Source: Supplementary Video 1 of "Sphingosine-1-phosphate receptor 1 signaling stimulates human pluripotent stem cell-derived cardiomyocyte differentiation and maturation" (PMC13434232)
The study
The authors differentiate human pluripotent stem cells (embryonic line H9 and induced lines) into cardiomyocytes in flat culture, by switching WNT signalling on and then off. They test whether serum, the lipid sphingosine-1-phosphate (S1P) and its receptor S1PR1 affect this process.

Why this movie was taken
It shows live cultures after 14 days of differentiation. It is bright-field with no fluorescent marker, so colour tint carries no information. Clips appear to follow one another, each with its treatment printed at top left: the first is "Control" (standard protocol) and the last "VPC23019" (S1PR1 antagonist, 0.1 µM). The clips between are probably the paper's other conditions, fetal bovine serum (FBS, days 0–2), S1P (0.1 µM) and SEW2871 (S1PR1 agonist, 0.5 µM), but this is not confirmed; go by the labels. The cell line and frame interval are not stated. Scale bar is given as 200 µm, though none is evident in the first and last frames.

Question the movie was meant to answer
What do the cultures look like under each treatment, and is there any spontaneous movement, where and how much?

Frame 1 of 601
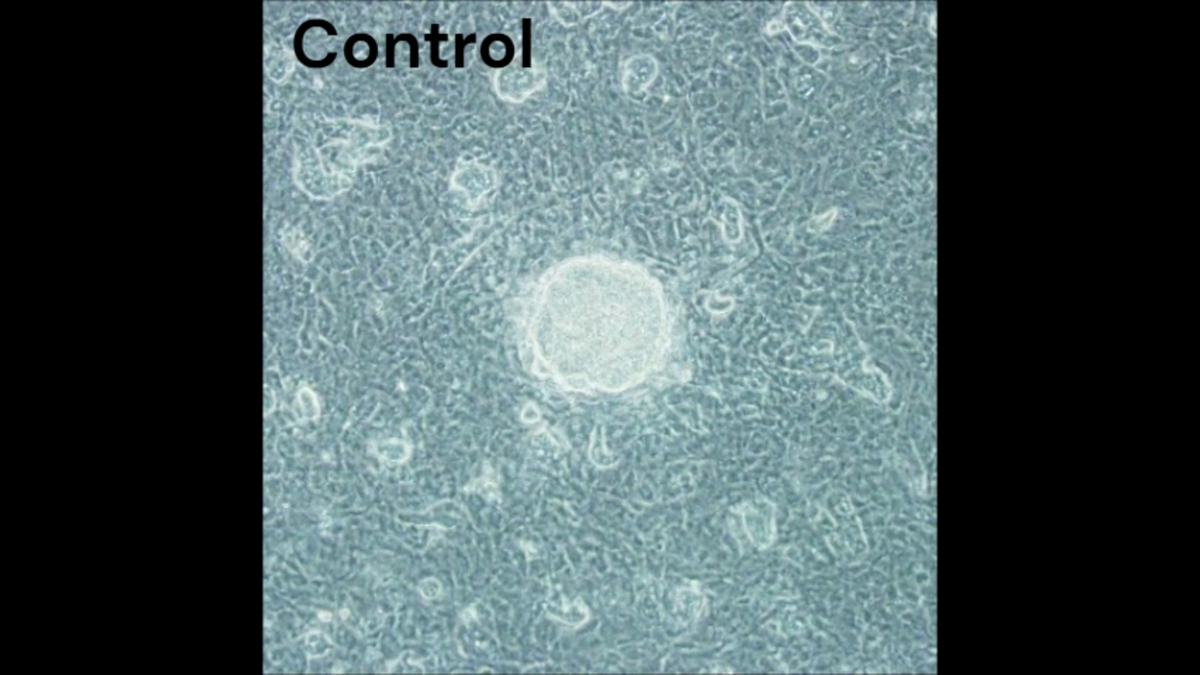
The system is a sheet of human pluripotent stem cells 14 days after they were pushed toward heart muscle. In this kind of protocol, early WNT activation drives the cells into mesoderm, and later WNT inhibition lets cardiac progenitors form and mature into cardiomyocytes. Such cardiomyocytes usually beat unprompted by this age: their membranes depolarise spontaneously, calcium enters and triggers further release from internal stores, and sarcomeres shorten. Gap junctions pass the excitation on, so a connected sheet contracts together, while isolated patches twitch alone. The experiment asks whether serum, or S1P acting through the G-protein-coupled receptor S1PR1, changes how much contracting muscle forms.

In this control culture the cells have survived and packed into a confluent, finely textured layer, with a few longer strands or folds running through it. The layer is not flat everywhere: one large, sharply rimmed round body and many smaller rings interrupt it. The large one is probably a fluid-filled dome or cyst, although a compact cell aggregate is possible. Nothing here identifies cardiomyocytes, since non-muscle cells can form a similar sheet, and a single frame cannot show beating. Rhythmic displacement in later frames would be the functional evidence.

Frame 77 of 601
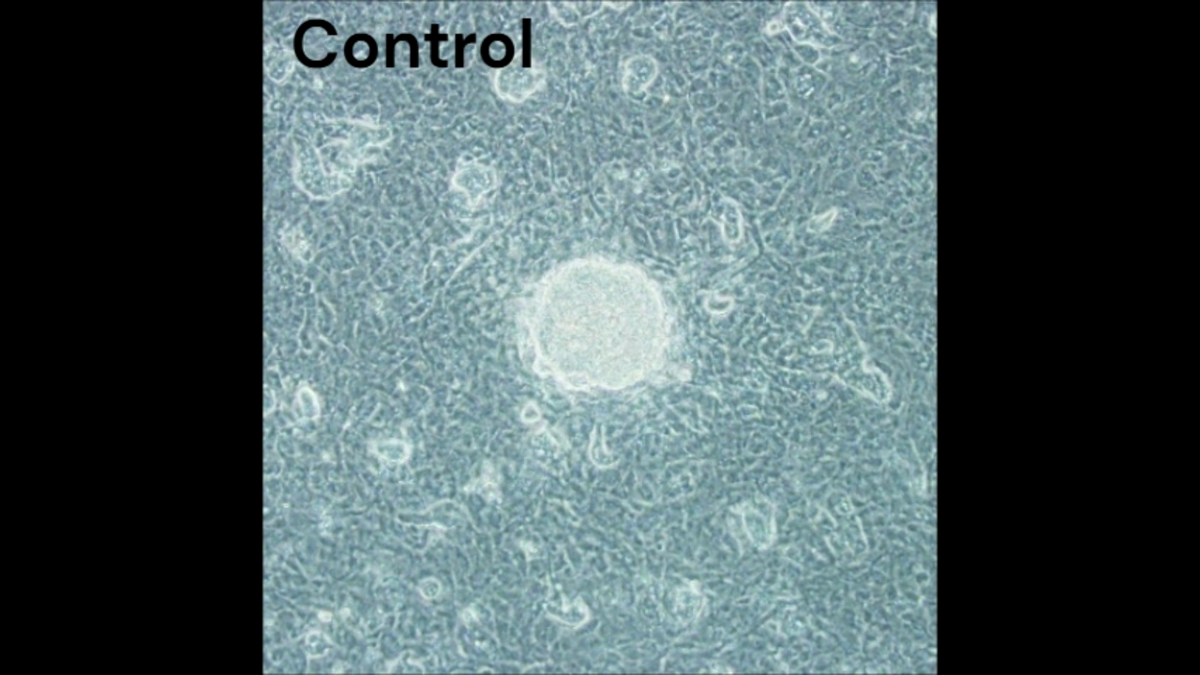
The control culture contracts in two small, separate places. The large round body draws in within a few frames early in the interval, eases back over about 20 frames, rests, and is drawn in again now. Its radius falls by only about 2%, but all round the rim. Quick shortening and slower recoil fit cardiomyocytes in or beside the wall shortening as calcium rises and lengthening as it is cleared. Growth or fluid loss would not reverse this way, and a stage jolt would carry the surrounding sheet, which keeps its place.

A small ring nearly two body-widths away also twitches twice: first together with the body, then alone around the middle of the interval while the body rests. It stays slack during the body's present contraction. The two places probably hold separate muscle groups, each firing on its own pacemaker, with little conducting muscle in the sheet between them.

The body may be pulled passively by muscle around its base, so its movement does not settle whether it is a cyst or an aggregate. Two beats at each place are too few for a rate, especially with the frame interval unknown.

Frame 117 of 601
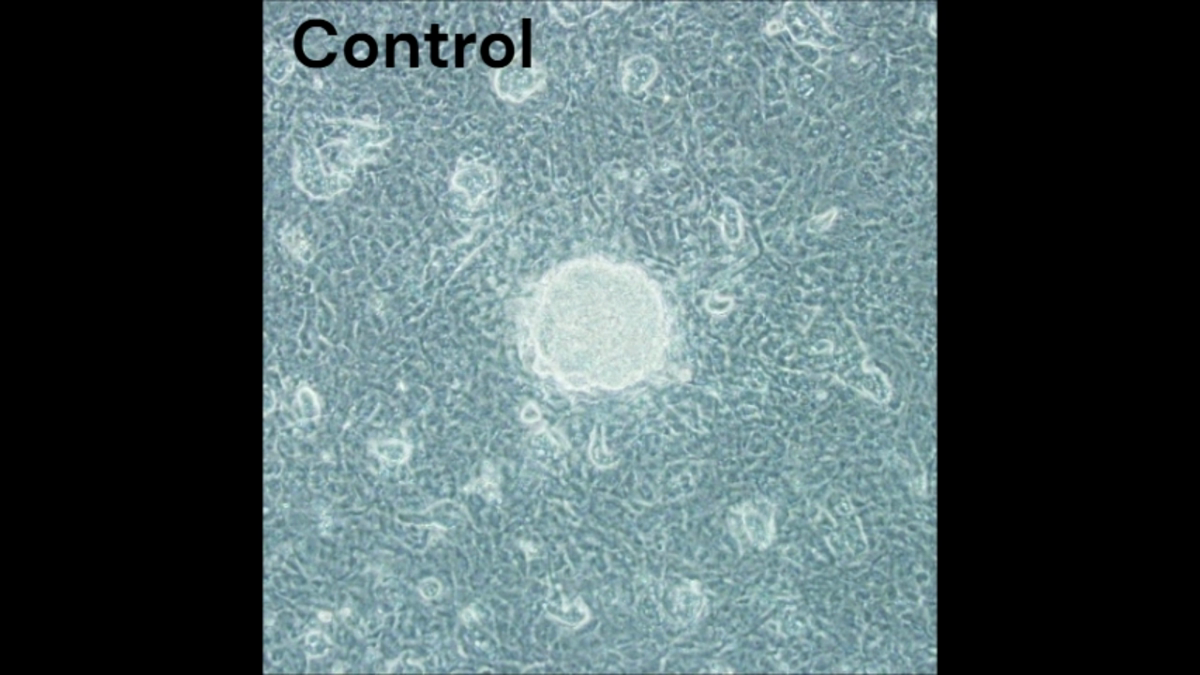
The control's two contractile spots keep beating out of step, which strengthens the case for separate pockets of heart muscle. The large round body eases back to its wider outline in the first part of the interval and rests. In the last few frames its whole rim draws in again by about the same small amount, a third contraction that is still under way. The body's contractions began about 65 and then about 45 frames apart, so its rhythm is uneven.

The distant small ring rests while the body relaxes, then contracts for a third time about a dozen frames before the body does, and it is still drawn in now. Its spacing is uneven too. If excitation spread through the sheet, the two would be expected to keep a fixed order and delay; instead each probably depolarises at its own pace, as weakly coupled, immature cardiomyocytes can.

The confluent layer between them does not move visibly, so it probably holds little muscle, or muscle too weakly coupled to be recruited.

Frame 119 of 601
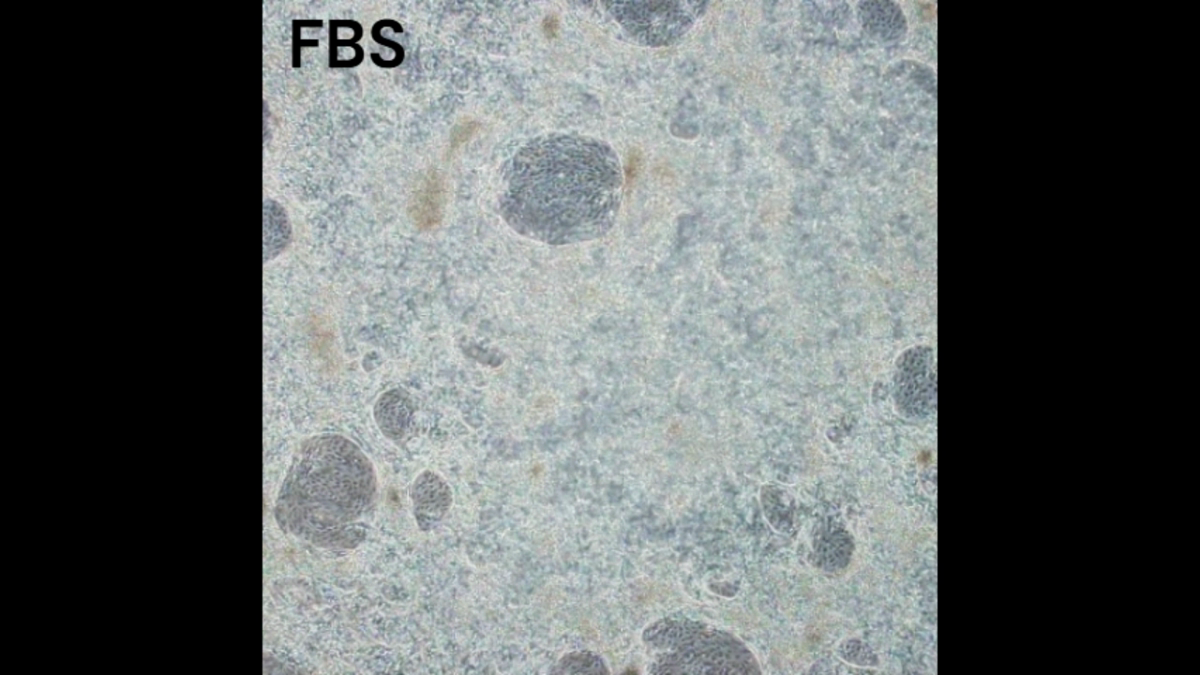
The movie now moves to a different culture, one labelled FBS, so the contrast with the control is between treatments and is not a change over time. If serum was given only on days 0–2, as the background suggests, what we see is its legacy some twelve days later. Serum carries S1P along with many other growth factors and lipids, so it could have altered early survival, proliferation or mesoderm choice, and S1PR1 is only one possible route.

These cells have built a denser, grainier layer, probably several cells thick, interrupted by smooth-edged round patches in which small, closely packed cells can be made out. The patches may be windows where the thick tissue has pulled back from a thinner layer beneath; the taut, rounded rims would fit tension, but raised domes are also possible. Thickness does not identify muscle, and one frame of this culture cannot show beating.

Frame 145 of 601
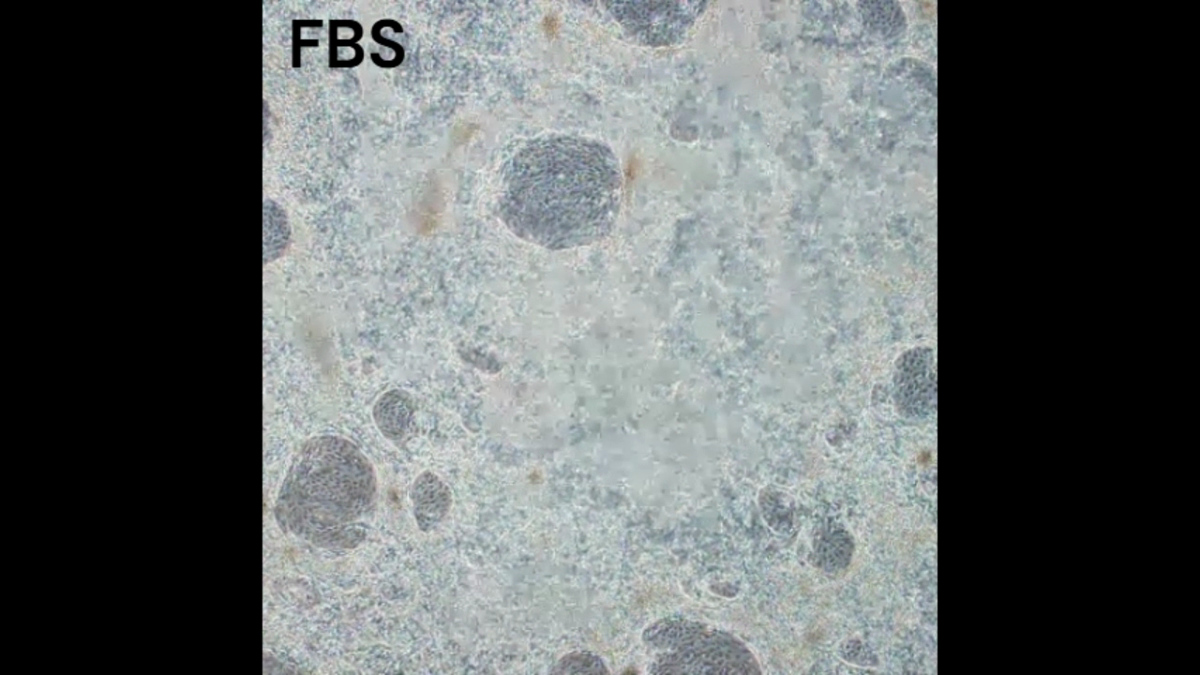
The serum-treated sheet contracts as a wave that spans far more tissue than the control's twitching spots. The tissue by the border with the cluster of round patches shortens first, in the first half of the interval, and is already relaxing by the current frame. The thick layer in the middle follows: its dark spot, the small elongated patch and the near rim of the large round patch are pulled toward that border in turn, with the rim still on its way now. The patches near that border barely move, so a stage jolt cannot explain this.

A shift that passes from one region to the next fits excitation spreading through coupled cardiomyocytes, each releasing calcium and shortening as the signal reaches it. Mechanical dragging alone would move near and far tissue almost together, although dragging surely adds to the movement. Contraction need not follow the electrical order exactly: in other iPSC-cardiomyocyte sheets the two can differ [PMC7511828].

The cells in the centre have not dissolved; their lost texture is video compression. One wave cannot give a rate or show whether S1PR1 signalling is responsible.

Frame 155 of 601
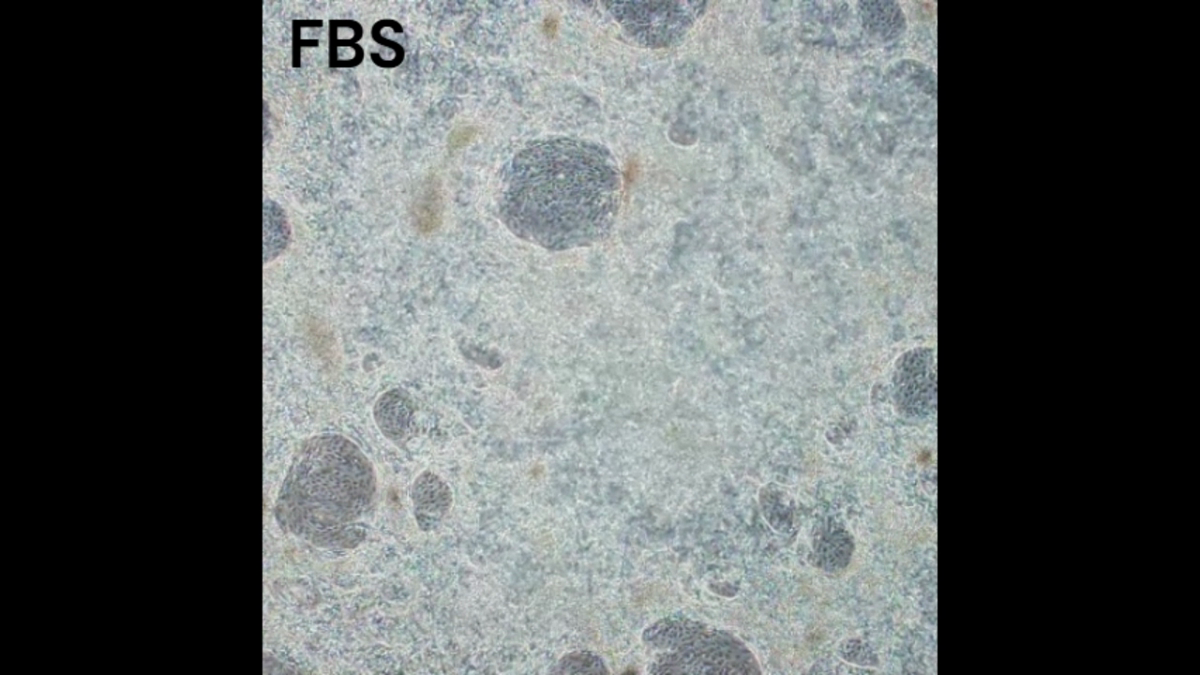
The contraction wave moves on through the serum-treated sheet, so one part relaxes while another is still shortening. The dark spot in the thick layer springs back almost to its resting place, and the small elongated patch loses most of its displacement, as calcium is cleared and stretched neighbours and matrix recoil. The near rim of the large round patch reaches its furthest point around the middle of the interval and has begun to return. Tissue beside and beyond that patch is still being pulled the other way, toward the region that contracted first.

Neighbouring structures therefore approach each other, but not because muscle is squeezing from both sides: one side is recoiling and the other is late in its pull. This delay across the field is what a spreading excitation predicts. Patches near the border where the wave started hardly move, which argues against stage or focus drift.

The central cells' returning texture is compression clearing, not regrowth. A second wave would be needed to show a repeated beat.

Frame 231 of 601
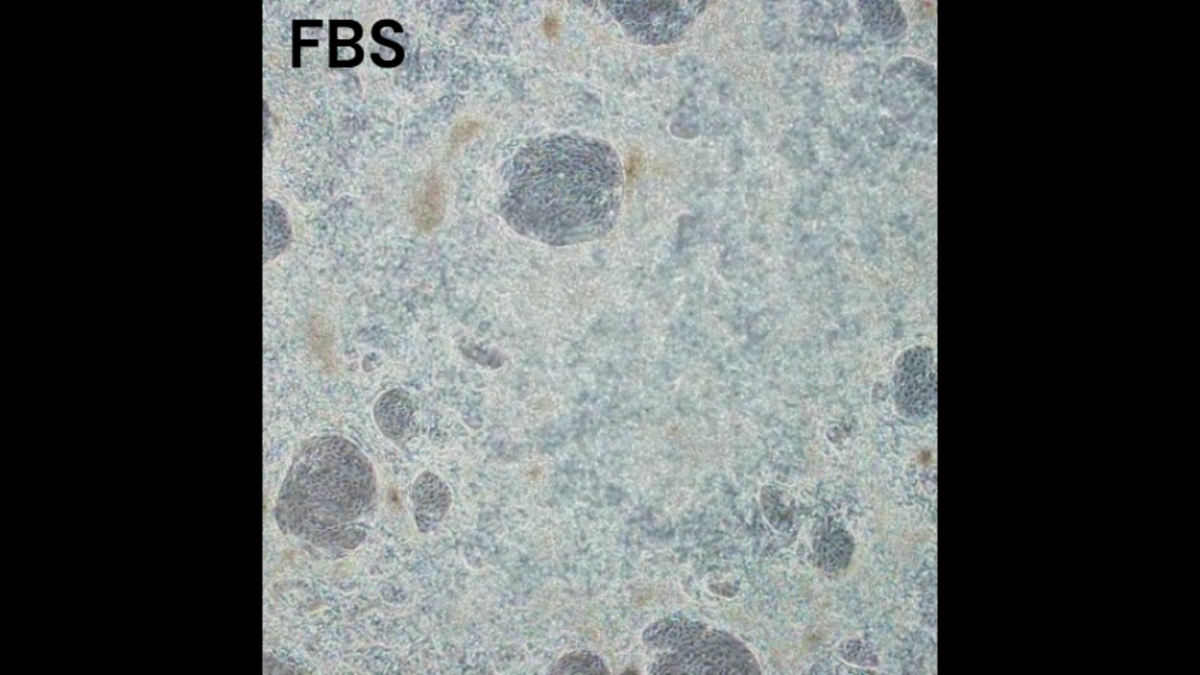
The serum-treated sheet completes its first contraction, makes a second, and is already beginning a third at one border, so it is beating heart muscle with little doubt. Early on, the large round patch's near rim returns and the tissue beyond it relaxes last. After a rest, the same sequence repeats: the border tissue by the cluster of patches shortens, then the middle of the sheet, then the region around the large round patch and beyond, and all of it recoils in the same order. By the current frame the border tissue is drawn in again while the large patch's rim has only started to shift.

Each wave takes about 30 frames to cross the field and returns about every 50 frames, so part of the sheet is active for most of each cycle. The constant order and interval suggest a stable pacemaker at or beyond that border, with excitation passed on through gap junctions. The earlier pull therefore ended in relaxation rather than lasting contracture.

Most of the tissue moves, against two small spots in the control, although dragging may exaggerate the muscle's extent. The movement alone cannot implicate S1PR1.

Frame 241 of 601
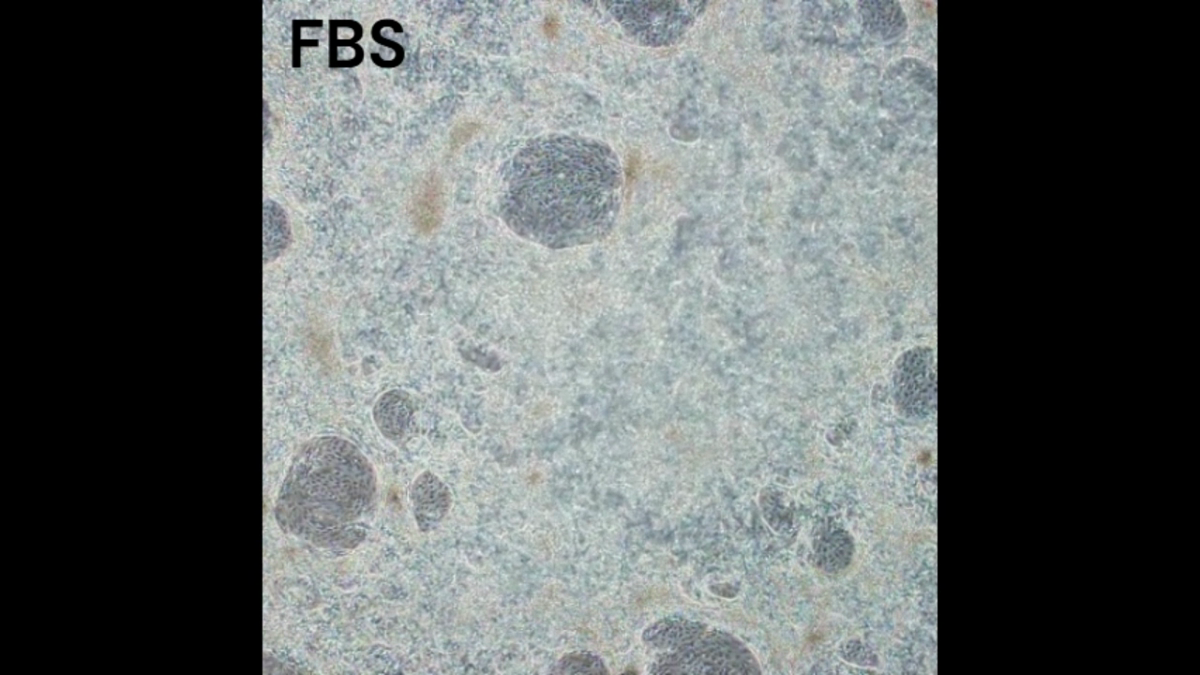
The serum-treated sheet is carrying its third contraction wave, which makes regular, spontaneous beating convincing. The wave was already under way when the interval began. The border tissue by the cluster of patches reaches its shortest state early on and is recoiling by the current frame. Meanwhile the two dark spots in the thick layer, the small elongated patch and then the near rim of the large round patch are drawn progressively toward that border. The spots travel farthest, while patches near the border barely move.

The wave keeps the order and the roughly 50-frame spacing of the first two, so it very probably starts from the same place. A steady source of this kind fits automatic cardiomyocytes that depolarise slightly earlier than their neighbours and pace the rest through gap junctions. The patches that stay put are probably non-muscle or firmly anchored areas that the surrounding muscle cannot pull far.

Tissue at the far side has moved little yet, and no relaxation there can be seen, so this beat is incomplete. The movement shows the order of contraction, not the electrical signal itself.

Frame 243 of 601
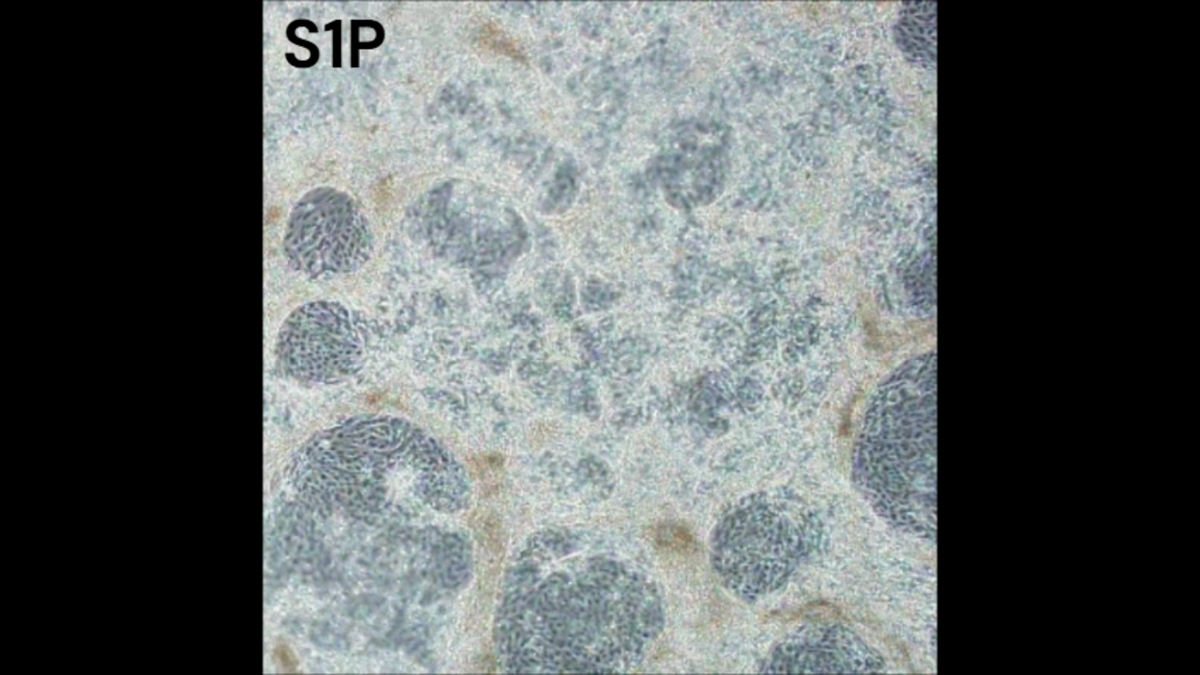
The movie cuts to another culture, labelled S1P, so the serum-treated sheet's third wave is cut off part-way, and nothing here is a change over time. S1P is one of the lipids serum carries, which makes this a narrower test of serum's effect. It can still act through several receptors: S1PR1 signals mainly through Gi, while S1PR2 and S1PR3 can also drive RhoA. In other work, S1P or the related lipid LPA given early increased the yield of human iPSC-derived cardiomyocytes, and the two together raised nuclear β-catenin and reinforced WNT-driven mesoderm induction [PMC5920079].

These cells have built a layer closer to the serum-treated one than to the control: thick, grainy tissue wraps around round patches of small, distinct cells. The patches are larger and more numerous here, and dense strands run between and along several of them. In one patch the cells line up in curved rows, which may reflect tension from the surrounding tissue. This architecture could be contractile muscle pulling back from a thinner layer, but one field and one frame cannot show that it beats.

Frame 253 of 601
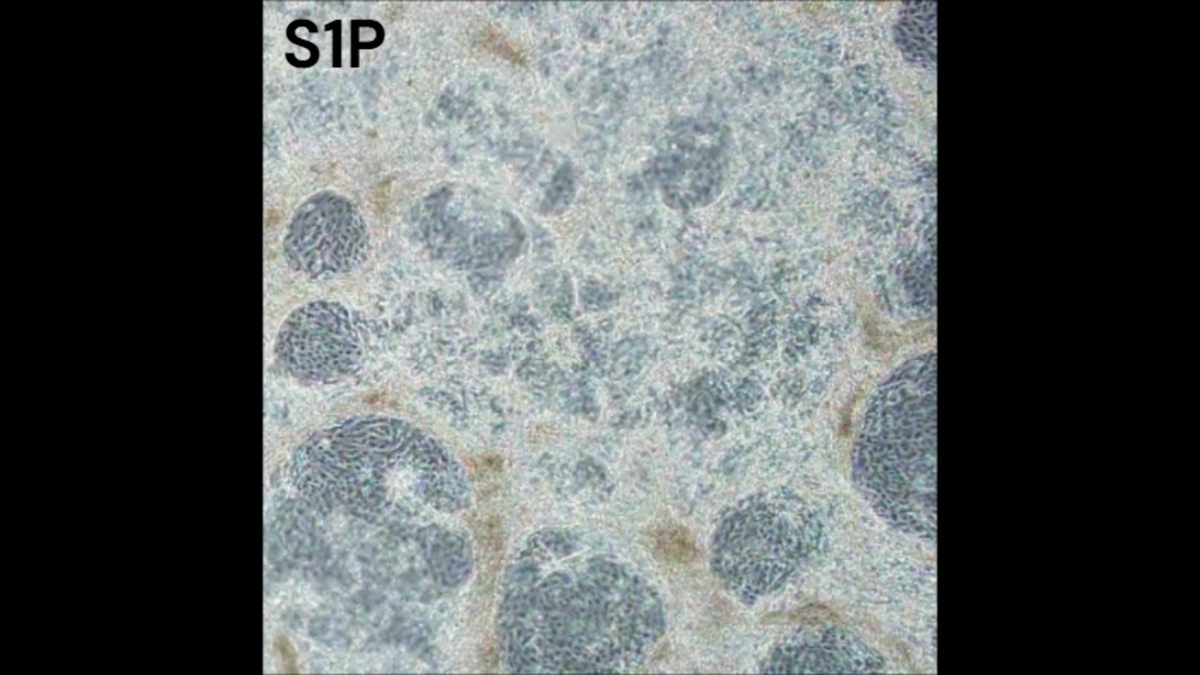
The S1P-treated sheet is contracting, and the active region lies around the patches at one border. Over the interval the upper rim of the small round patch is drawn in steadily, and the pigment-like spots above it are pulled the same way. The side of its larger neighbour that faces it is pulled toward it, and the tissue between the two closes up. That local shortening points to active muscle there and not to recoil. By the end of the interval the pull has reached the neighbour's inner rim and the small dark patch beside it, which begin to move toward the border. The next round patch below and the largest patches hardly shift, so this is not a stage jolt.

Cardiomyocytes in the thick tissue are probably shortening as calcium rises, around softer or firmly anchored patches that follow only partly. The later arrival at the neighbour's inner side could mean excitation spreading away from the border, or slow stretching of the tissue in between. The tissue was moving from the first frames, so the contraction may have begun before the cut. One movement cannot show beating, nor whether S1PR1 is involved.

